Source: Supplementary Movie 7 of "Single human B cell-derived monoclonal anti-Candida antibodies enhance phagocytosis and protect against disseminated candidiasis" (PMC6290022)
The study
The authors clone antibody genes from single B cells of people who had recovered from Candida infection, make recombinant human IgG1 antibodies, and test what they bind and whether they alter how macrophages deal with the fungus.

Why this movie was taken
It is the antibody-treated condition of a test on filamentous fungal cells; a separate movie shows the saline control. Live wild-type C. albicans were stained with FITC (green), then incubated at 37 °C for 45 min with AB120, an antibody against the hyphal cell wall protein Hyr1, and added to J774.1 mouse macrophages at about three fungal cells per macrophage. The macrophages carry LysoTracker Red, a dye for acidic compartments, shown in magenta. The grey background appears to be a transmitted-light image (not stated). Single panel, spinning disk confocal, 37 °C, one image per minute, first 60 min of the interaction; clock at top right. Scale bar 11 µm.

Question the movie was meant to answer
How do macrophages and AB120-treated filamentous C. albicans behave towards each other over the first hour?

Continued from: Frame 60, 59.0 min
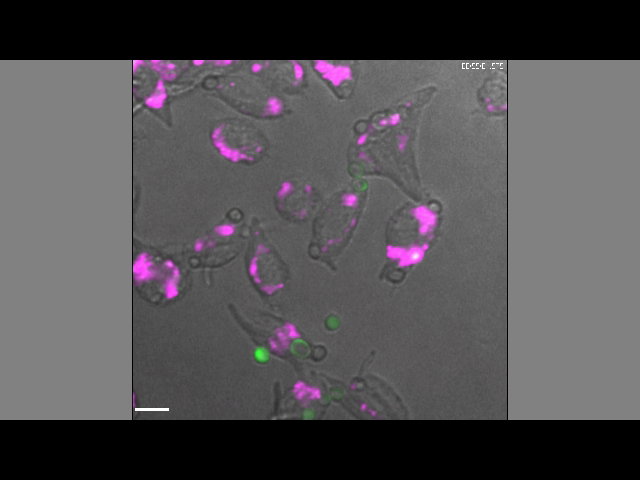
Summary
J774.1 macrophages meet filamentous Candida at short range, spread membrane along the hyphae, pull the fungus in and move acidic compartments toward the contact. From 2 to 5 min they extended toward fungi, and by 7–9 min the central macrophage probably contained a yeast body and its hypha, while the heavily loaded one had probably captured the oval fungus. From 9 to 14 min the upper-right macrophage migrated to a branched cluster and probably internalised part of it. Around 17 min two macrophages crawled along filaments toward largely stationary yeasts; by 24 min both yeasts had been drawn to the cell margin. From 30 to 42 min macrophages shortened, folded or dragged longer hyphae, probably by actin-driven retraction. After 42 min containment remained incomplete: hyphae were shared, slipped out and were covered again, and yeast bodies still bulged from cell margins at 59 min. LysoTracker-positive compartments often clustered near fungus, but no convincing ring formed. That fits other work, in which live wild-type C. albicans in J774.1 cells recruited LysoTracker only weakly (PMC4324242) and an acidotropic dye did not concentrate in unsealed phagosomes around hyphae (PMC5897098). FITC loss was an unreliable acidification cue: the label often returned, although it never came back on the heavily loaded macrophage's two yeasts.

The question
The movie answers this partly. Macrophages actively engage AB120-treated filaments, with migration (7–12 min), attachment and reeling-in (17–24 min) and sustained, often partial engulfment (30–59 min). Some contacts fail, and several free yeasts remain uncaptured. The fungi serve mainly as anchored or pulled targets; their hyphae do not visibly overrun or kill the macrophages in this field. Complete enclosure, phagosome maturation and fungal killing are not shown clearly. The frames at 7, 21, 42 and 59 min show the progression best. The saline movie shows the same kinds of behaviour: capture, spreading along hyphae and yeast bodies left bulging at cell margins. There, one central group of hyphae stays uncontacted until about 50 min, whereas here the branched cluster is reached within about three minutes of arriving; but cell positions differ, and one field each cannot show an AB120 effect. That needs counts over many fields.

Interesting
Two macrophages (central, heavily loaded) end with round fungal outlines at opposite poles. In each, one fungus was probably taken up by 9 min and another was reeled in at 17–24 min, so the poles probably record successive captures. Internal hyphae that poke out of the cell suggest open phagosomes. I am fairly confident of the sequence, less of the openness. Partial engulfment is common in other macrophages, about two thirds of hyphal events in one study (PMC5897098). Three-dimensional imaging with a membrane marker and an outside-only fungal stain would test it.

The upper-right macrophage's membrane slips from a hypha by 48 min and returns by 58 min. This suggests that engulfment stalls and restarts. I am fairly confident of the reversal, less so of its mechanism. Live actin imaging and Fcγ receptor blockade could test it.

Some free yeasts without a visible filament remain uncaptured, while captured ones are often held by hyphae. Hyr1-directed opsonisation could cause this bias, but size, settling or chance encounters could too, and saline-treated hyphae are held in the same way; confidence is low. Compare capture of hyr1-null fungi, isotype-control antibody and labelled AB120.

